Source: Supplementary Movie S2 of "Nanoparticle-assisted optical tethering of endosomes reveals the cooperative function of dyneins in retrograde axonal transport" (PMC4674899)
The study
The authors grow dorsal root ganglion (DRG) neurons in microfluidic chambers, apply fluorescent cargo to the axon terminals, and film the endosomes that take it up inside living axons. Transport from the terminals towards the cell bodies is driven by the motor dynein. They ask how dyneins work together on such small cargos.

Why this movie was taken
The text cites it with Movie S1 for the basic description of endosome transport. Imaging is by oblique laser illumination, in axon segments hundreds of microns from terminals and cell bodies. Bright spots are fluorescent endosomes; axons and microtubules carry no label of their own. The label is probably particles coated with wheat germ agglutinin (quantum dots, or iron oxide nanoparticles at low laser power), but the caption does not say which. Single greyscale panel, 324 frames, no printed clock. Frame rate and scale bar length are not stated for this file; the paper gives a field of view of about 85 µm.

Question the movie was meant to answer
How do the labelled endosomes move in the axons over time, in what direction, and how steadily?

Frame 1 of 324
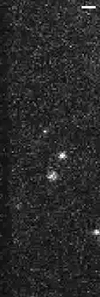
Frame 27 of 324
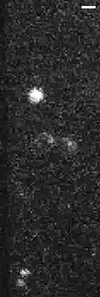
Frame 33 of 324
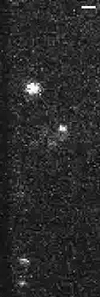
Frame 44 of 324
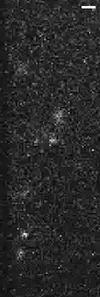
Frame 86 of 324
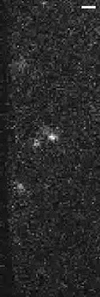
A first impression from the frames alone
Pauses and a reversal cluster where cargo paths cross. Joining positions across the sheets gives two oblique paths. One is the brightest early endosome, which goes from beside the straggler's lane to the opposite lateral edge (frames 1-102). The other is the diffuse cargo, which crosses the other way and ends at the straggler (240-305). By eye, several slow sites lie within about 1-3 µm of a projected crossing. These are the left-lane halt and lingering faint endosome before frame 103, the middle-lane creep at 74-85, the diffuse cargo's own pause at 284-293, the straggler, and the middle-lane retreat at 146-165. The brightest endosome's long halt (44-95) and, more loosely, the runner's stall (190-207) also lie near a crossing. The long left-lane arrest does not fit, and other cargos cross without pausing. A crossing could squeeze an axon, create a swelling, or make the cargo change height or microtubule. The link to crossings is a guess, and chance is possible because the lanes are dense.

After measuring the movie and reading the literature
Do transported endosomes pause where paths cross?
In this movie 6 of 16 endosome pauses lie near points where two slanting cargo paths cross other paths, but the link disappears when all detected crossings are counted and is not seen in the one comparable movie, so it is unproven and may well be chance or ordinary local obstacles.

The tests the claim most needs could not be run: no axon membrane is labelled, and crossings were not chosen blind to the pauses. The broader test that could be run came out against it.

Endosomes here mostly move one way, with occasional halts. The first reader noticed halts where two slanting paths cross the lengthwise lanes. The paths are real: a bright endosome runs obliquely right to left, halts at frames 48-92 and leaves by 102; a diffuse one climbs from lower left, slows at 283-292 and reaches the stopped straggler near 308. It then sharpens and follows that lane upwards, so it may join rather than cross.

At the five chosen sites there is an excess. Six of 16 mid-field pauses lie within about 2 µm, against 2.1 expected (p=0.013). Eight of 16 passages there are slow, against 19% at random points, and 1.5% of virtual path pairs do as well. The excess holds at most pause settings. All of this speaks for the reader, but the sites were picked after the pauses were seen, and two of the six pauses belong to the oblique cargos.

With every automatically found crossing, 4 of 16 pauses are near against 4.6 expected. Steep crossings alone lean the reader's way without significance (3 against 1.8). That automatic list is imperfect and could hide an effect. Ten pauses, about eight separate places, lie 4-15 µm from the chosen crossings, including the longest arrest. Half the passages are not slow, and the retreat begins 2.6 µm past its crossing. In sister movie S1, 13 of 66 pause segments are near crossings against 12.0 expected: one movie and a weak negative.

What is seen is pausing, some of it near projected crossings in one movie. What is untested is why. I favour ordinary local pausing plus chance overlap, about 65%. Position-specific pauses and reversals at microtubule ends are known, as is stalling by stationary organelles and actin-rich regions, and jams at cytoskeletal intersections in non-neuronal cells. Channels 3 µm high hold axons at several depths, so a projected crossing need not be contact.

In the parts I examined, the source paper neither reports nor plots pauses against crossings; Figs 2-5 were not opened. Steep axon overlaps slowing cargo remain possible, about one in eight.

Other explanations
1. Steep axon-over-axon crossings impede cargo: about 12%. For: 6 of 16 pauses and 8 of 16 slow passages at five sites. Against: sites chosen after the pauses, all-crossing and S1 tests null, eight passages not slow, retreat offset 2.6 µm. No axon is visible, so crossing axons are not shown.
2. Height or track change where paths meet: about 10%. For: fitted sigma of A goes from 3.2 to 5-6 px; K goes to 6-8 px, then about 3.2-3.5 px beyond the straggler, following its lane. Against: fits on dim spots are noisy; C and C2 also change width while moving.
3. Laser-linked tethering as in the source paper: about 8%. For: small to-and-fro of the long arrest. Against: label and laser power of S2 unknown; fast recoils not tested at this frame rate.
4. Tracking or repeated-frame artefact: about 5%. Repeats removed and the main pauses are plain in kymographs, but some joins are uncertain.

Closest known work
Nearest opened: PMC7873188. Axonal vesicles pause at microtubule ends, some where a stalled vesicle already sits, with slightly more reversals there. Same: position-specific pauses and reversals. Differs: other cargo, no path crossings.
PMC6823667 (opened): review; stationary cargo, mitochondria and actin-rich regions stall passing axonal cargo, citing Che et al. 2016 and Sood et al. 2018. Same: local slow sites. Differs: obstacle inside the axon.
PMC10645962 (opened): cargo jams at cytoskeletal intersections in non-neuronal cells. Differs: not between axons.
PMC9008462 (opened): BDNF quantum dots in DRG axons show runs, pauses, rare reversals, stationary spots. No crossings in the passages read.
Che et al. 2016, PMC4695265: not available, known by title and citations only.
What is left as new would be only the crossing link between axons, which is not established here. Ten searches found no test of it, which is not proof of absence.

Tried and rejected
Nine pause settings, with and without A and K: hand-picked excess mostly persists, automatic-crossing excess never appears. Shifting crossings along the field: 2.3% of shifts reach 6 pauses within 7 px, 11% within 10.5 px, where p on random points is 0.08-0.13. Angle filters: none significant. Virtual path pairs and per-passage slow fraction: p about 0.015 in favour, not corrected for choosing sites after the pauses. Weaknesses of my null tests: the automatic list missed K-middle, places A-left at y71 rather than y66, and repeats dense-lane overlaps, all of which could hide an effect. Trajectories were stitched by hand waypoints; joins such as D to the middle lane and H to J are uncertain. The y190 site (two halts, f71-83 and f301-324, plus a faint lingering spot) is also a chosen crossing, so it cannot separate an obstacle from a crossing.

